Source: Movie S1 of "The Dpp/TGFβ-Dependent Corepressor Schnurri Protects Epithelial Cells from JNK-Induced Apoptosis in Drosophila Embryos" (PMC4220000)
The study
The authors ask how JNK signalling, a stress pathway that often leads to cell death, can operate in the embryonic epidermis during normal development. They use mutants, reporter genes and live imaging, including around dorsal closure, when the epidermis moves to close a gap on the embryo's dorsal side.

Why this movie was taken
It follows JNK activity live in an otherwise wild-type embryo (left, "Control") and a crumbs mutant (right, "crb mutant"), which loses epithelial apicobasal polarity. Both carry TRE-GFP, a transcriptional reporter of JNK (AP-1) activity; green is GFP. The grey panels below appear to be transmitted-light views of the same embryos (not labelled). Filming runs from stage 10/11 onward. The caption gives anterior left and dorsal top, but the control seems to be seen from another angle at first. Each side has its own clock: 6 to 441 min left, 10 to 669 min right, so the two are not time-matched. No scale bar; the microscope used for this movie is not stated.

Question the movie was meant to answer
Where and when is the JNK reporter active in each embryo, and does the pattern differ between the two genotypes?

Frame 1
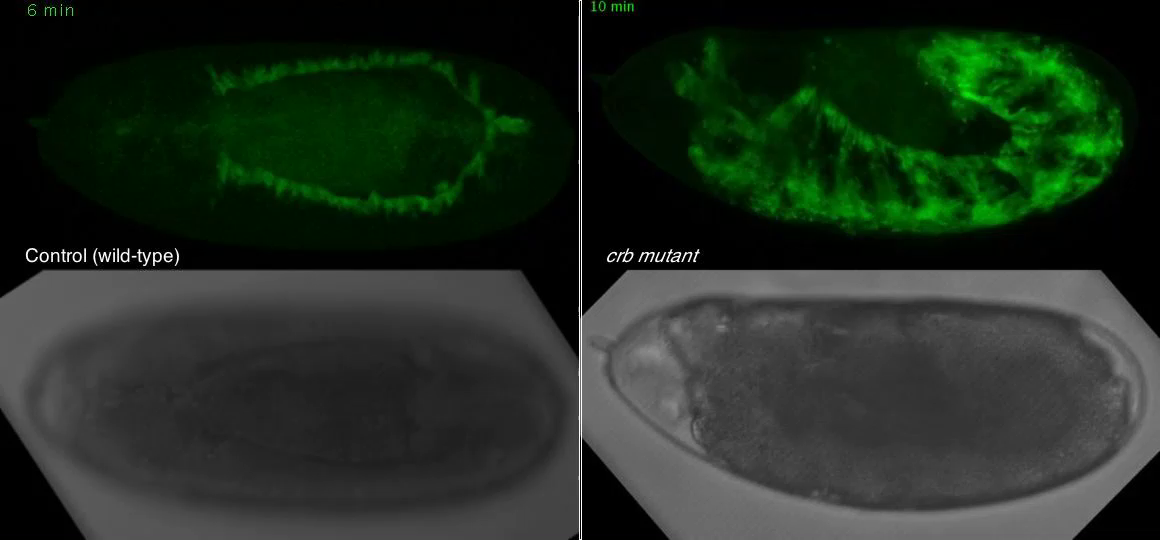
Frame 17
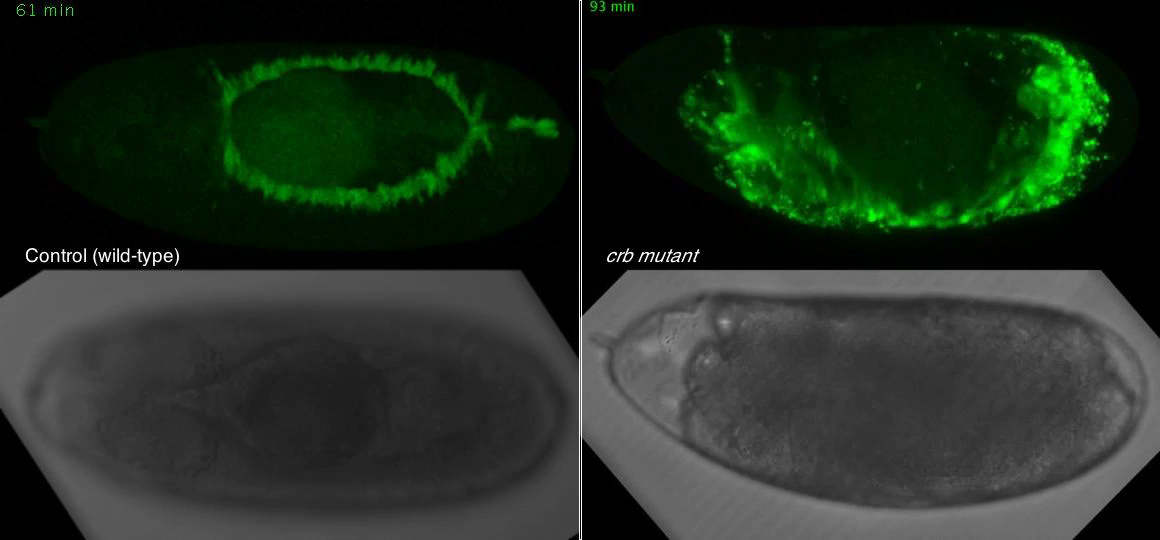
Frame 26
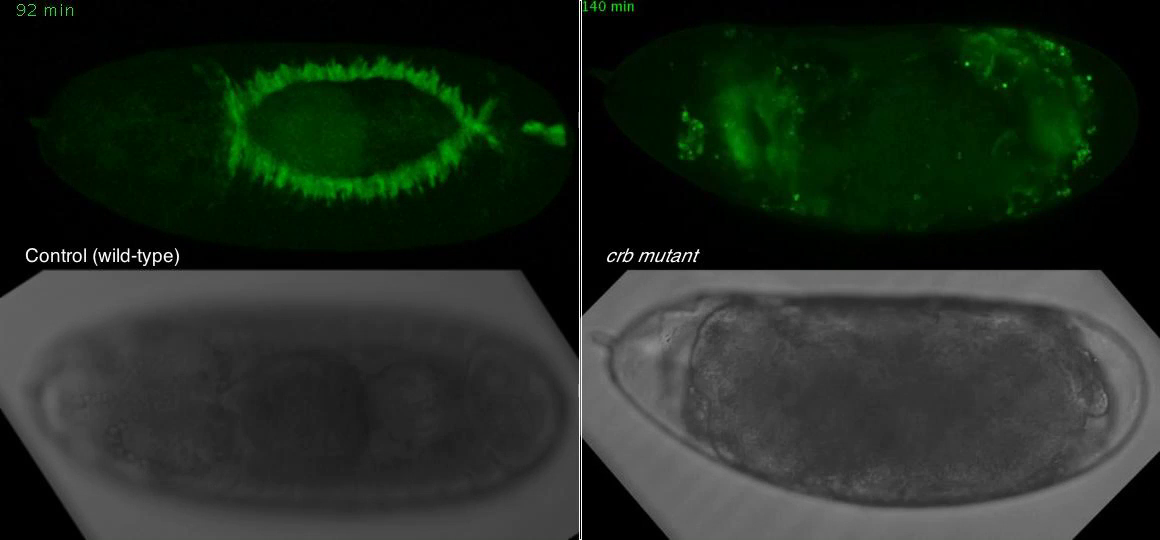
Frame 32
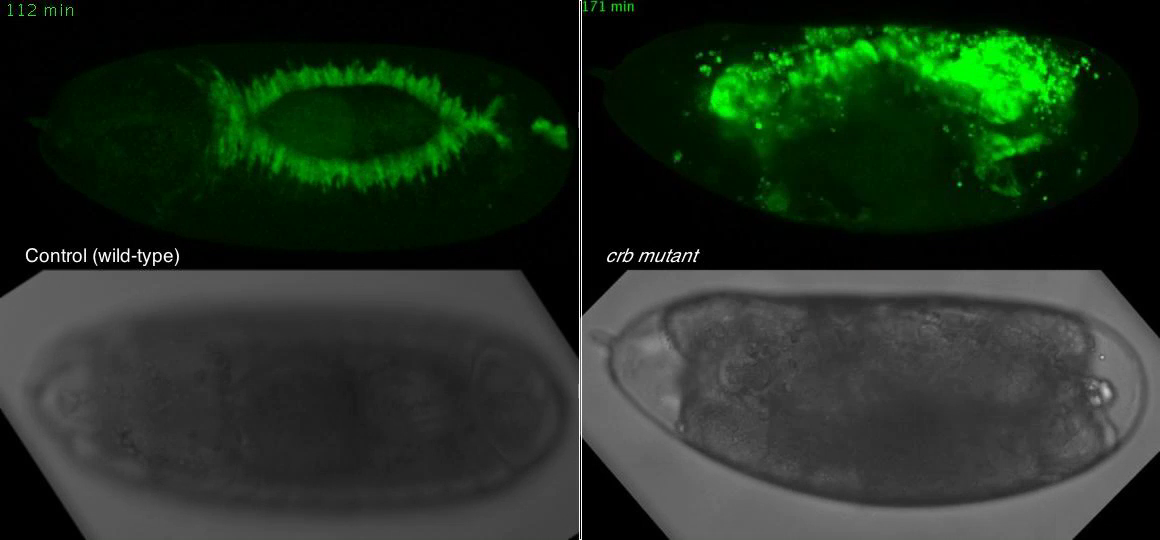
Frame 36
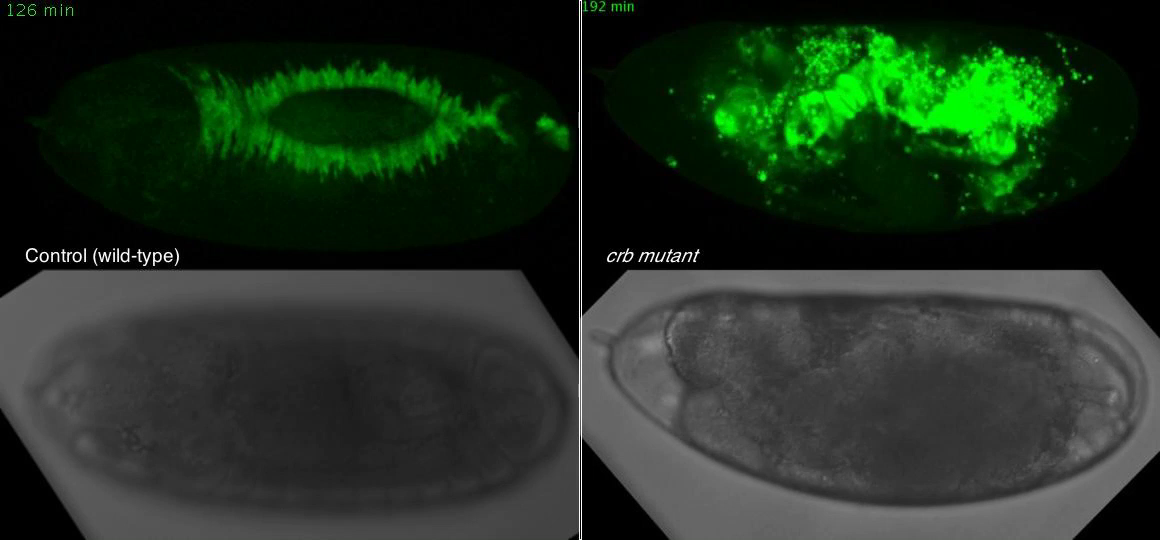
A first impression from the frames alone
Strongly reporting dorsal-margin cells keep their shape longer than the JNK-reporting epidermis behind them. Seen: in the first flank (frames 1-15), a smooth margin of aligned striations faces the yolk, while rounded bodies gather along the outer, ventral side and at the tail. In the second flank (frames 36-59), a row of elongated cells again lines the yolk, with dense loose bodies behind it. The same polarity appears on both sides, so chance or viewing angle is a weaker explanation. Known: leading-edge cells normally combine JNK activity with Dpp expression, and JNK elsewhere can be pro-apoptotic. Inference: dorsal-margin cells may have a local survival cue, such as Dpp signalling, that lets them tolerate both JNK and polarity loss. Fragmentation would then depend on cell identity as well as JNK level. Alternatives are that these cells simply adhere better, or that saturation hides fragments inside the margin.

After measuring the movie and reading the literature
Top-edge skin cells outlast their stressed neighbours
In one fly embryo whose skin cells lack normal top-to-bottom organisation, cells along the back edge stay elongated while strongly reporting stress signalling and tissue farther out breaks into round bodies; the source paper already reports that such dorsal cells are spared from death and shows that the Dpp signal protects them.

The contrast is real in the one crumbs embryo filmed, on both its flanks, but the movie cannot test its cause: there is no caspase, Dpp-signalling or cell-identity marker.

The epidermis bordering the yolk keeps an elongated, striated outline while round bright bodies collect farther out. On the anterior part of the second flank I counted 1-5 round bodies per frame in unsaturated pixels of the edge and 16-20 in the tissue behind, in 5 of 5 frames. With two more frames and 36 detector settings the direction held in 252 of 252 comparisons. Matching brightness shrank the difference to about 1.8-5.4 fold but left it in 7 of 7 frames. On the first flank, almost unsaturated, bodies in the outermost fifth rose from 3.4 to 6.2 per 1000 pixels over frames 1-16 while the yolk-side fifth fell from 3.5 to 2.1. The intact control band scores 2.1-3.2, the detector's background.

Several results narrow this. At frames 1-4 the two sides of the first flank do not differ, and its cleanest zone lies behind the edge, so protection is not confined to edge cells. The posterior second flank is too saturated to read, and there the edge bins are not cleaner than the middle. The comb itself is 20-46% saturated. Seeing both flanks does not exclude viewing angle, because the edge always faces the middle; frames 40-44, with the cloud well inside the outline, are the better evidence. No cell was followed, so 'longer' is not a measured lifetime.

The proposed explanation, Dpp letting dorsal cells tolerate JNK and polarity loss, is the source paper's thesis. It states that most crumbs epidermal cells die except a dorsal band about ten cells wide, despite strong JNK activity. Reaper and caspase are ventrolateral. Losing the Dpp receptor or Schnurri brings both into the dorsal domain, mutating the Schnurri site in a reaper reporter turns it on there, and extra Schnurri removes reaper from crumbs embryos. Much of the proposed check was thus already done, in fixed embryos.

A mechanical contribution remains possible: ventral collapse in crumbs mutants is linked to excess neuroblasts and impaired actomyosin. No other movie shows crumbs, so repetition is untested. What remains is a live illustration, in one embryo, of a published result that the movie's legend does not point out.

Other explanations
1. Dorsal cells are mechanically or adhesively better off; ventral collapse in crb is linked to excess neuroblasts and impaired actomyosin (PMC5829512). May contribute (20-30% as an added cause); not tested here. It does not account for dorsal reaper and caspase returning in tkv crb and shn crb, and that paper also reports dorsal defects in crb.
2. Saturation hides fragments in the edge: true for the posterior of flank 2 and possible inside the saturated 20-46% of the comb; not for flank 1 (0-0.5%). Brightness matching reduced but did not remove the difference. About 5-10% as the whole explanation.
3. Limb projection: edge faces the centre and outer tissue faces the limb on both flanks, so two flanks do not exclude viewing angle, contrary to the first reader. On flank 2 the cloud's centre is at 0.39 of the half-width by frames 40-44 and the contrast persists. For flank 1 it is not excluded. About 5%.
4. Round bodies are macrophages carrying GFP debris: not excluded; would still imply death nearby.
5. Comb is not epidermal, or its units are groups of cells: no marker. 5-10%.

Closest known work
PMC4220000 (source; opened and read): nearest paper. Same mutant, same spatial claim, same Dpp mechanism. Difference: fixed reaper and caspase staining there; live reporter shape here. What is left as new is only the live illustration and count in one embryo.
PMC5829512 (opened, passages): cites Kolahgar 2011 for ventral worse than dorsal in crb; offers a neuroblast and actomyosin explanation.
Kolahgar et al. 2011 (PMC3119309): tried, not in the open collection; known only through citations.
PMC5495517 and PMC6231689: opened for keywords only, no relevant passage.

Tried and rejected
A stricter, larger-scale detector missed many visible bodies and was replaced. Automatic depth bins on flank 2 mix comb with dim halo and did not cleanly separate edge from tissue behind, so hand-drawn regions were used and then tested over 36 settings and with brightness matching. Comb spacing against control teeth was unreliable because of saturation. Splice or duplicate check: frame differences vary smoothly and none is zero. Dropped from my first version: 'persists for at least the first five hours', because no cells were followed across the roll. Rejected: the argument that two flanks exclude viewing angle.

